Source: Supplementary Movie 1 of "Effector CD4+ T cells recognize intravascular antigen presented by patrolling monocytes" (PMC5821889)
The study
The authors use intravital multiphoton microscopy of kidneys in anaesthetised mice to examine how CD4+ T cells behave inside glomerular capillaries, and how they might respond to antigen located there.

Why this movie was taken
It is part of the baseline description, before any antigen or transferred cells are given. The mouse is a non-inflamed C57BL/6. Its own CD4+ T cells are labelled with an injected anti-CD4 PE antibody (called red in the text, shown as magenta here) and the vasculature with Qtracker 655 (blue). Single panel, opening with a title card. The methods describe z-stacks about 150 µm deep with 6 µm steps, usually every 30 s; how the stacks are displayed here is not stated. Most imaging used a hydronephrotic kidney, but this is not specified for this movie. The bright magenta objects around the field are not individually identified. Real duration 16 min, with a printed clock. Scale bar 15 µm.

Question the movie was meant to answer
What do endogenous CD4+ T cells do within glomerular capillaries when there is no inflammation, and over what time?

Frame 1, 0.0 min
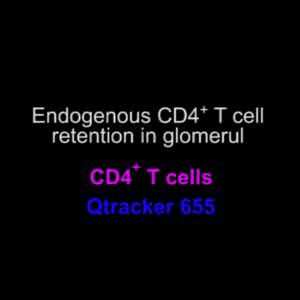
The glomerulus is a tuft of looping capillaries fed by an afferent arteriole and drained by an efferent one. Fenestrated endothelium, basement membrane and podocytes filter plasma across the capillary walls, while mesangial cells support the loops from within. Blood passes through at high pressure and flow, so a freely carried lymphocyte should cross the tuft within seconds. Intravital work shows that neutrophils and monocytes nonetheless pause and crawl inside these capillaries even without inflammation, for about 3.5 and 17 minutes on average [PMC10909409]. In inflamed glomeruli β2 integrins hold them longer, but no adhesion-molecule blockade tested so far has abolished the resting retention [PMC10909409], so what holds cells in a healthy tuft is unsettled.

This experiment asks whether the mouse's own CD4+ T cells do the same. Anti-CD4 PE binds the CD4 co-receptor on their surface, though it reports identity, not activation, and some monocytes or macrophages can carry CD4 at low levels. Qtracker 655 stays in the plasma and outlines the capillary lumen, so a cell's position can be judged against it. With stacks probably about 30 s apart, flowing cells would appear once at most, and a cell seen in the same place in successive frames was probably held there.

The tissue is not yet visible: this frame is a title card, naming "retention" as the behaviour of interest. The physiological state is known only from the background, an uninflamed mouse without added antigen.

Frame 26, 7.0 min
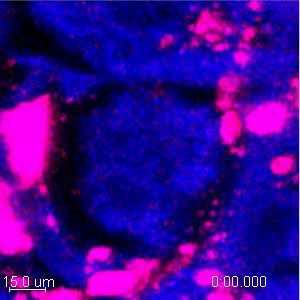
At time zero on the movie's clock, the glomerulus is filled with plasma and seems to hold no CD4+ T cell. The Qtracker signal marks a rounded tuft about 60 µm across, though individual loops are not resolved. The dark rim around it is probably Bowman's space, where filtrate collects and a plasma-confined tracer should stay out. The tissue beyond the rim is as bright as the tuft, probably from blurred peritubular capillaries or autofluorescence, so this signal shows where plasma may lie but not whether it is flowing. An empty tuft is plausible at rest: lymphocytes are sparse in blood and most should pass between stacks, so any cell held later can be dated from its arrival.

The strong signal in the anti-CD4 channel lies outside the tuft or along its edge. A resting T cell is roughly 6–8 µm wide, whereas the largest bodies exceed 20 µm and others are clusters of granules only a few micrometres wide. Most of these bodies, and above all the largest, also outshine their surroundings in the Qtracker channel. They are more likely autofluorescent tubular or interstitial material, or phagocytes that took up antibody and tracer, than T cells. Some smaller bodies are near lymphocyte size, so shape alone cannot exclude them; movement within the lumen would be better evidence.

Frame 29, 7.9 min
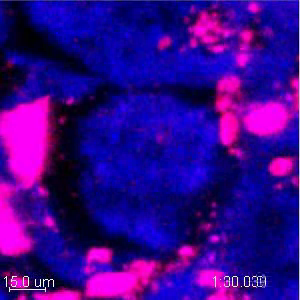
A CD4+ cell may just have entered the glomerular capillaries, but the evidence is still weak. At 1:30 on the movie's clock, a faint anti-CD4 spot, roughly 3–4 µm across, appears near the middle of the perfused tuft, where none stood out in the three preceding time points. It is dimmer and smaller than a whole labelled T cell should be, so it could be the edge of a cell lying mostly outside the displayed depth, a cell caught in passing, or noise. The clock confirms 30 s sampling, so only its persistence into the next time point would point to adhesion to the endothelium.

The bright bodies around the tuft keep their shapes and relative positions for 90 s. Lymphocytes crawling at several micrometres per minute would probably have shifted visibly, which favours fixed autofluorescent material or sessile phagocytes, although arrested T cells are not excluded. The capillaries stay filled with Qtracker.

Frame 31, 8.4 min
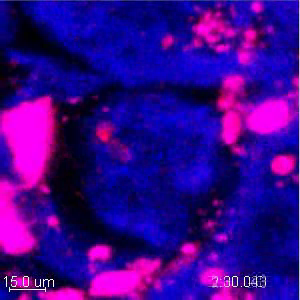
A CD4+ cell, probably a T cell, is now more convincingly inside the glomerular capillaries. At 2:00 the faint central spot gives way to a dim, lymphocyte-sized patch about 7 µm across and 5 µm away, so the earlier signal was perhaps a cell edge rather than noise. By 2:30 that patch is gone, and a brighter body of similar width lies nearer the tuft's edge, with a dim extension trailing back toward the centre.

The two positions are about 20–25 µm apart, or 40–50 µm/min, too fast for ordinary crawling. Either the first cell let go, was carried by flow and caught again, or it left and another arrived; 30 s sampling cannot separate these. The extension could be a deformed cell body in a narrow loop, or a second cell partly out of focus. Retention at the new site still needs another time point. The surrounding bodies shift only slightly, together with the tissue.

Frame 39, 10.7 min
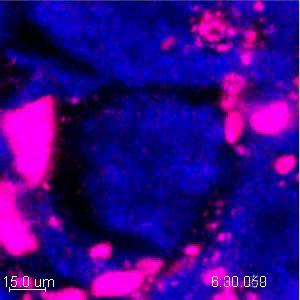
The glomerular capillaries have released or lost sight of the first CD4+ cell, and later held another only briefly. The cell near the tuft's edge is gone by 3:00, so retention at that site lasted less than a minute. The tuft then looks empty at every time point to 5:30. At 6:00 a CD4+ body of about 6 × 10 µm appears in another part of the tuft, nearly 30 µm from the earlier site, and by 6:30 it too has disappeared.

The second body is probably a new arrival squeezed along a narrow loop, though the first cell returning from outside the displayed depth cannot be excluded. A compact outline suggests slowing or brief adhesion more than free flow, but one time point cannot prove it. Surrounding bodies keep their appearance, so loss of focus is unlikely. Qtracker still fills the tuft, but it would also mark stagnant plasma; the coming and going of cells is the better sign that blood is moving. So far, visits are short, with no clear crawling or long arrest.

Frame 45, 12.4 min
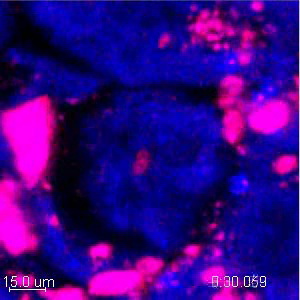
The uninflamed glomerulus is now briefly holding a CD4+ cell, the first in this movie to stay in place between time points. The tuft is empty from 6:30 to 8:00. At 8:30 a ragged CD4+ cell of about 8 × 11 µm appears, and by 9:00 it has been replaced by two compact cells 19 and 26 µm away, with fainter patches elsewhere. These distances are too great for crawling in 30 s, so flow probably moved the cells or brought in new ones.

By 9:30 the brighter cell is gone, but the dimmer central one remains, shifted by less than 2 µm. Flow would have cleared a free cell, so it is probably adhering to endothelium or wedged in a narrow loop; the images cannot separate these. A slight depth change could explain the other cell's loss, since the granular cluster outside the tuft looks different and Qtracker-bright bodies, perhaps phagocytes holding tracer, appear nearby.

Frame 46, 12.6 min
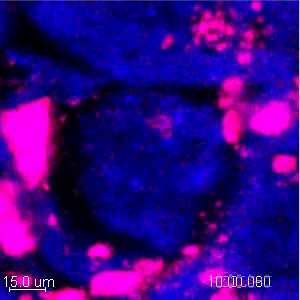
The central CD4+ cell has left its place in the glomerular capillaries by about 10:00 on the movie's partly garbled clock. It was therefore held for at least 30 s but less than about 90 s, so any adhesion or wedging was quickly reversed. A dim, hooked CD4+ body about 9–10 µm across now lies roughly 17 µm away, inside the tuft. That is about 35 µm/min, too fast for ordinary crawling, so either flow carried the released cell to a new catch point or a second cell arrived. The new place is within about 1 µm of where the faint patch lay at 2:00, so this loop may be one where cells tend to slow or lodge, though two visits could coincide by chance.

The patchy, hollow outline fits CD4 labelling at the surface of a cell bent around a narrow loop, although two overlapping cells or movement during scanning could look the same. The Qtracker-bright bodies near the tuft have vanished, which makes fixed, tracer-laden phagocytes less likely unless focus shifted. The surrounding bodies look much as they did at 9:00, when the central cell was visible, so a change in depth is an unlikely reason for its loss.

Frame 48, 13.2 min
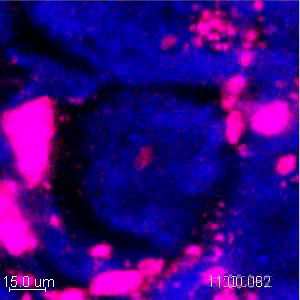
The glomerular capillaries have held at least one CD4+ cell at every time point since 8:30, and a cell now occupies a place used shortly before. At 10:30 two bodies lie inside the tuft, a rounded one about 6–7 µm wide and a slimmer one. This makes it more likely that the hooked shape at 10:00 was two overlapping cells, though one cell plus a new arrival fits too. By 11:00 only one elongated cell, about 6 × 10 µm, remains near the tuft's centre, within about 2 µm of where a cell of similar size and tilt sat at 9:00 and 9:30. That place was empty at 10:00 and 10:30 with the surroundings still in focus, so the loop was probably vacated and filled again, either because it catches cells or because the same cell came back.

The positions from 10:00 to 11:00 are mostly 7–11 µm apart per 30 s, or roughly 15–22 µm/min, shorter than the earlier jumps. Rapid crawling is therefore possible for the first time, as are short slips along the endothelium between brief holds. Because the cells look alike, fresh arrivals from flow cannot be excluded. The lost cell either re-entered flow or left the displayed depth. The surrounding bodies shift less than about 1 µm, so drift does not explain these moves.

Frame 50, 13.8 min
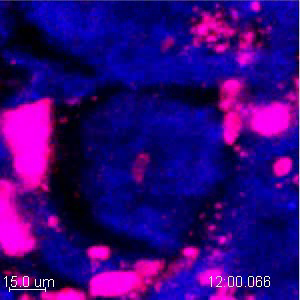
The glomerular capillaries now hold a single CD4+ cell for at least 60 s, the longest clear dwell so far, and its behaviour looks like a pause followed by slow crawling. From 11:00 to 11:30 the cell stays in place, within about 1 µm, with much the same outline of roughly 6–7 × 10 µm. By 12:00 it has lengthened to about 13 µm and its centre has advanced about 4 µm, while its neighbours shifted mostly less than 1 µm. That is about 8 µm/min, within the range for lymphocyte crawling.

The leading end has moved about 6 µm and the trailing end only about 3 µm, as expected if a protruding front leads an adherent rear. The cell could instead be slipping passively along a narrow loop under flow, and one step cannot separate these. Its interior is dimmer and patchier, perhaps because it is stretched or partly out of focus. Qtracker filling shows open lumen but would look the same in a stagnant loop, so a local stop in flow remains another possible reason for its stay.

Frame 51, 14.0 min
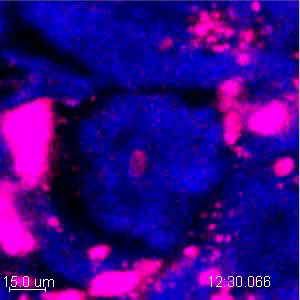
The glomerular capillaries still hold the same CD4+ cell at 12:30, extending its visible stay to at least 90 s, but it has stopped advancing and drawn its front back. The cell has shortened from about 13 to 11 µm, and its centre has moved about 2 µm backward while the surrounding tissue moved less than 1 µm. The end that had just pushed forward has withdrawn, or dimmed, over about 2–3 µm, whereas the rear has hardly moved and has, if anything, slipped back by less than 1 µm. A crawling lymphocyte can extend a protrusion and take it back when it does not hold. Passive recoil of a cell stretched in a narrow loop would look the same, as would a small tilt that takes the front out of focus, so this step does not strengthen the case for active crawling.

The anti-CD4 signal is strongest at the rear and weaker toward the front, so most of the cell body probably stayed at its earlier hold. If blood is flowing in this loop, the cell is resisting it by endothelial adhesion or by wedging; Qtracker filling cannot tell whether it is.

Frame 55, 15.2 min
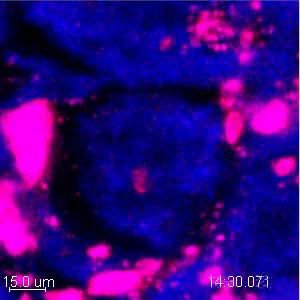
The glomerular capillaries keep holding the same CD4+ cell to 14:30, a visible stay of at least 3.5 minutes, far beyond a seconds-long passage in flow. The cell alternates slow and fast phases. By 13:00 its front has stretched out again to where it reached at 12:00, and from then to 14:00 it wobbles within 1–2 µm and stays about 12–13 µm long, so its net advance in the two minutes since 12:00 is only about 1 µm. In the next 30 s it moves about 4 µm, roughly 9 µm/min, while the surrounding bodies shift mostly less than 1 µm.

During that fast step, the trailing end moves about 5 µm and the leading end less than 4 µm, so the cell shortens to about 10–11 µm. Stretching, withdrawing and re-extending a front, and then pulling the rear forward is what a crawling lymphocyte does, and on endothelium it would usually depend on integrins, though no adhesion molecule is tested here. A deformable cell slipping through a tight loop could also stick and release. The direction of flow, which could help separate these, is not visible. The tuft remains filled with Qtracker.

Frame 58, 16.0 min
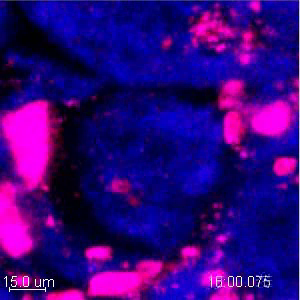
The CD4+ cell stays in the glomerular capillaries until at least 15:30, a visible stay of 4.5 minutes, and probably begins to change direction. From 14:30 to 15:30 its main body moves only about 1 µm, but it tilts and extends a dim process sideways, stretching to roughly 13–16 µm. By 16:00 the main body lies about 8–9 µm away on the side toward which the process extended, while neighbours shift about 1 µm or less. If this is the same cell, it has crawled or slipped at roughly 17 µm/min, about twice its earlier fast steps, extending its stay to 5 minutes.

Probing followed by movement of the body favours active crawling, but only weakly: the new position is centred about 6 µm from where the tip of the process lay, so the body did not simply flow into it. The second, smaller patch about 8 µm away also lies off the earlier path; it could be the cell's rear bent around a loop, or another cell partly out of focus. With Qtracker still filling the tuft, this uninflamed glomerulus shows mostly brief visits and one minutes-long retention, without added antigen.

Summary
Glomerular capillaries normally carry lymphocytes through within seconds, so a CD4+ cell that stays put is probably adhering to endothelium, wedged in a loop, or in a loop where flow has stopped. In this uninflamed glomerulus, which stayed filled with Qtracker throughout, both short and long stays occurred (times are from the movie's clock). Filling alone does not prove flow, but the sudden arrival and loss of cells suggests it. The tuft began without an evident CD4+ cell. Faint signals at 1:30 and 2:00 preceded a clearer cell at 2:30, gone by 3:00, and another cell appeared only at 6:00. From 8:30 CD4+ cells were present at every time point. At first they changed position or turned over, with one held about 30 s between 9:00 and 9:30. That place was empty at 10:00 and 10:30 and occupied again at 11:00. From then one cell stayed until at least 15:30. It advanced about 4 µm by 12:00, drew its front back and stretched it out again with almost no net gain until 14:00, advanced another 4 µm with its rear catching up, and then extended a side process. By 16:00 probably the same cell had moved toward that side. Repeated extension, withdrawal and rear movement fit active crawling, probably on endothelial adhesion molecules, but passive slipping through a tight loop is not excluded.

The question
The movie answers partly. Without inflammation or added antigen, CD4+ cells appear intermittently within the glomerular capillaries. Most visits last about a minute or less, and one cell stays at least 4.5 minutes, probably 5. The 2:30 frame shows a brief visitor and the 10:00 frame part of the phase of changing positions. The 12:00 frame shows the retained, elongated cell, and the 16:00 frame its probable last position, about 11 µm away. Retention is therefore clear for one cell, crawling is likely, and adhesion is inferred. One glomerulus cannot give typical dwell times, 30 s sampling misses flowing cells, and the longest stay is cut off by the movie's end.

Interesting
1. CD4+ cells were sparse before 8:30 and continuously present afterward, and two places in the tuft were each occupied twice, at 2:00 and 10:00 and at 9:00 and 11:00. Local flow may have slowed, or certain loops may be narrower or more adhesive, but chance is quite possible, so confidence is low. Longer recordings of many glomeruli, with red-cell velocity measured and stopping places mapped, would test this.

2. The retained cell alternated pauses with faster steps, took back and re-extended its front, and put out a process before apparently turning. This suggests it was searching the endothelium, with low to moderate confidence, because the last position did not match the tip of the process closely. Faster imaging with flow direction visible, blockade of LFA-1 or α4 integrin, and fixed T cells or deformable beads as passive controls would separate crawling from slipping.

3. The retained cell's anti-CD4 signal was often dim and patchy. It could be a stretched or defocused T cell, or a CD4-low monocyte; monocytes stay and crawl in resting glomeruli for about 17 minutes on average [PMC10909409]. A T cell is more likely, with moderate confidence. Co-labelling TCRβ and a monocyte marker, with an isotype control, would settle its identity.

